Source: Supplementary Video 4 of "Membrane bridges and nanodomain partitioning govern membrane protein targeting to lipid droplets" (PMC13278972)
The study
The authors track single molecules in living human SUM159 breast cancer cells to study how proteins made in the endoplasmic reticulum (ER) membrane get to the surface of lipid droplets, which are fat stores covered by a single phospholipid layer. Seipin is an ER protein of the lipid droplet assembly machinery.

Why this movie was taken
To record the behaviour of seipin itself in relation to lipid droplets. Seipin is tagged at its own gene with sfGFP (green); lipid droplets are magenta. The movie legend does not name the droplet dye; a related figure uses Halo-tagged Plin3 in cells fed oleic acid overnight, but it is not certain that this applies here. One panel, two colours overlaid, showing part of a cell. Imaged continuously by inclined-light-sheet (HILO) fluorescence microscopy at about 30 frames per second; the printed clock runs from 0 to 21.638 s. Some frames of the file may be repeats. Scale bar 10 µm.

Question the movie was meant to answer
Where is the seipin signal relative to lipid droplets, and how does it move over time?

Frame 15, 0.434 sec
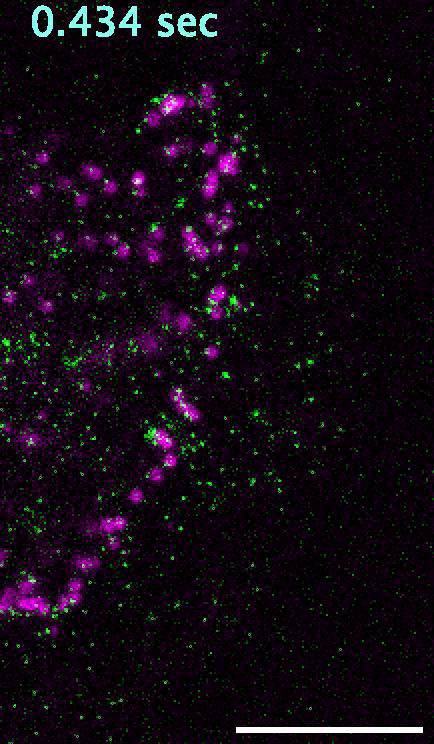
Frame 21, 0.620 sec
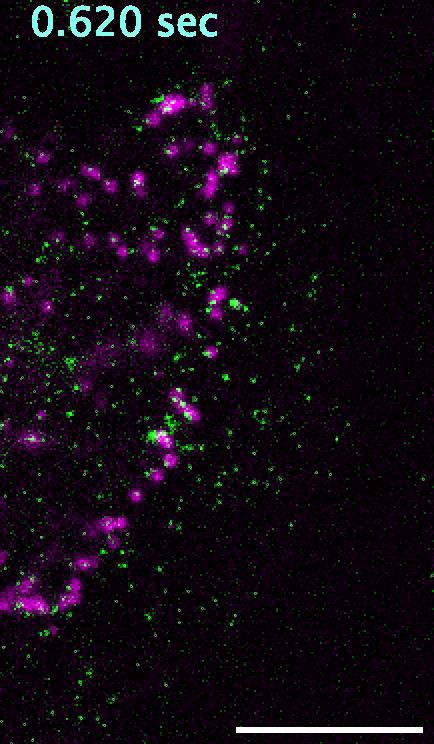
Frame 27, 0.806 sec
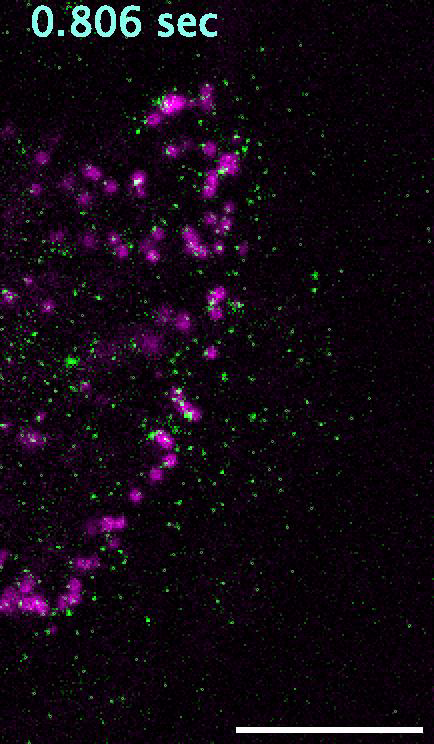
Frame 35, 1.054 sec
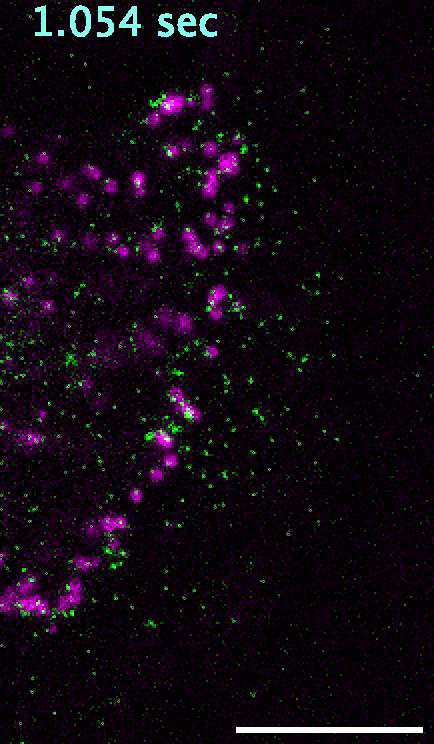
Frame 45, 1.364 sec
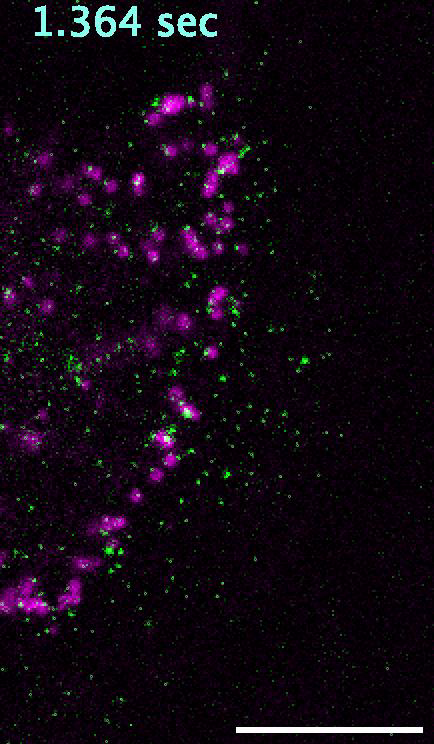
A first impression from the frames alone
A droplet-free seipin site far out in the ER is reoccupied at nearly the same place from about 0.4 s to about 19 s. Seen: a seipin focus recurs within roughly half a micrometre of one place in early frames (0.434-0.806 s), is bright near 4.96 s, and recurs near 6.6, 8.1, 9.3, 14.2 and 19.2 s. The notes treated the early peripheral focus and the late peripheral pair as separate short episodes; the contact sheets suggest one long-lived site. Known: freely diffusing ER proteins would leave such a spot within seconds. Inference: this may be an anchored ER site, such as a junction, an organelle contact, a very small nascent droplet or a pre-marked assembly site, either holding one complex or being refilled. Sampling is sparse, so chance recurrence is not excluded.

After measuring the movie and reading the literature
Peripheral seipin spot is several slow, lingering complexes
In the one cell filmed, a patch of outer endoplasmic reticulum about 4 µm from any visible fat droplet holds seipin for all 21.6 s, as what look like two or three slowly wandering complexes that meet and part, a degree of crowding that slow diffusion alone can produce.

The reader noticed that seipin keeps turning up at one place in the thin outer ER, about 4 µm from the nearest visible droplet, and suggested one anchored or refilled site.

What cannot be tested comes first. There is one seipin movie, one cell and one site, chosen because it stood out. No ER, mitochondrial or nascent-droplet marker is present, so any anchor or its absence is inferred.

The patch is real. It lies 3.98 µm from the nearest droplet, and 116 of 116 time bins contain at least one focus within 0.76 µm. It ranks at the top of peripheral discs by focus count. Drift is about 0.1 µm and no kept frame repeats.

What it contains differs from the description. Two foci about 1 µm apart are there from the start, drift together near 5 s and part; three are seen at about 10 s. The bright frame at 4.96 s is an overlap: 631 and 631 before, 1338-1576 merged, two again afterwards. Late specks are partly detection rings drawn over weak signal.

Is an anchor needed? The premise was that a diffusing ER protein leaves within seconds. Peripheral seipin foci have D about 0.02 µm²/s, about twice droplet foci. Simulated independent walkers at that speed produce a patch as crowded as the real one in 18 of 40 runs with random dropout and 34 of 40 with bleaching; full occupancy is reached in 1 of 40 and 40 of 40. At D 0.1-0.3, 0 of 48 runs reach the crowding.

One measurement goes against pure uniform diffusion. The peripheral map is more stable through the movie (correlation 0.645) than at D 0.02, where 4 of 80 runs match it; D 0.01 with dropout matches in 8 of 12. Slower or mixed mobility, an uneven ER or some trapping is therefore likely across the periphery. One focus here, from 4 to 16 s, looks confined, but so do 16% of peripheral tracks. My linker also misses fast molecules.

Mobile, droplet-free seipin foci with no preferred ER domain were described in fly cells in 2016. Extended Data Fig. 8f seems to plot this cell, flipped, with a hot spot at this position, undiscussed (aligned by eye). The Methods presume such dense regions are droplet-associated; this one has no visible droplet, a mild caution.

Verdict: a persistent group of foci, wrongly read as one reoccupied site, for which slow diffusion is the simplest but not the only explanation.

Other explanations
1. Anchor or trap for seipin (junction, organelle contact, assembly site), about 18%. For: top-ranked peripheral patch; the map is more stable than uniform diffusion at D 0.02; full occupancy beats 39 of 40 dropout runs; one track (4.09-16.00 s) has MSD flattening near 0.046 µm² at 3 s, against 0.065 for droplet foci and 0.183 for peripheral foci. Against: full occupancy occurs in 40 of 40 bleaching runs; 16% of 165 peripheral tracks are at least as confined at 1.5 s; identity through the overlap is ambiguous; site chosen after the fact.

2. Nascent or sub-resolution droplet, about 8%. For: the confined late focus; a small non-significant magenta excess. Against: excess below the peripheral 99th percentile; two to three foci wander about 1 µm, where one seipin contact per droplet is typical. A droplet below dye sensitivity is not excluded.

3. Fast free molecules refilling the spot, about 4%. Against: continuous bands; 0 of 24 runs at D 0.3 reach the count, though 2 of 12 with bleaching order reach full occupancy.

4. Pure artefact, about 2%. Against: foci move, split and bleach; rings exaggerate only weak frames.

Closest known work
Nearest: PMC5035145 (Wang 2016, opened). Same: endogenous GFP-seipin foci in the ER, many more foci than droplets, many off droplets at 3 h of oleate or later, moving along tubules, tips and junctions without preferring lunapark junctions, slowing on droplets. Differs: Drosophila S2 cells, apparent speed rather than dwell at one place, fewer foci tracked. Left as new: only the description of one persistent multi-focus patch in a human cell.

PMC9935593 (review, opened): ER, ER-droplet and ER-mitochondria seipin pools; partially immobilised complexes before droplet markers. Covers the anchoring rivals; no such patch.

PMC6063926 (opened): Pex30/MCTP2 ER subdomains where droplets form; about 40% of yeast Sei1 puncta there. No fast seipin tracking.

PMC13278972 (source, opened): same movie; hot spots mapped, not discussed.

PMC7615794, PMC10853036 (abstracts only): seipin defines droplet formation sites.

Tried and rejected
One complex held at a point: rejected, 2-3 foci. Refilling after vacancy: rejected at 0.76 µm, 0 of 116 bins empty. Hidden droplet: none detected in magenta, not excluded. Fast-diffusion null fails on count; slow-diffusion null fits count and, depending on dropout, occupancy, but under-predicts map stability at D 0.02. Checks failed from a filter fault and were discarded, except the droplet distance from a check. A check's simulation without dropout gave full occupancy in 6 of 6 runs at D 0.02; checks add dropout and bleaching order. The ring detector also picks noise outside the cell, and my focus detector finds about 8 per time bin beyond x 190, mostly outside the cell, so counts carry some false positives. LiveDrop in the ER was not measured: labelling differs.

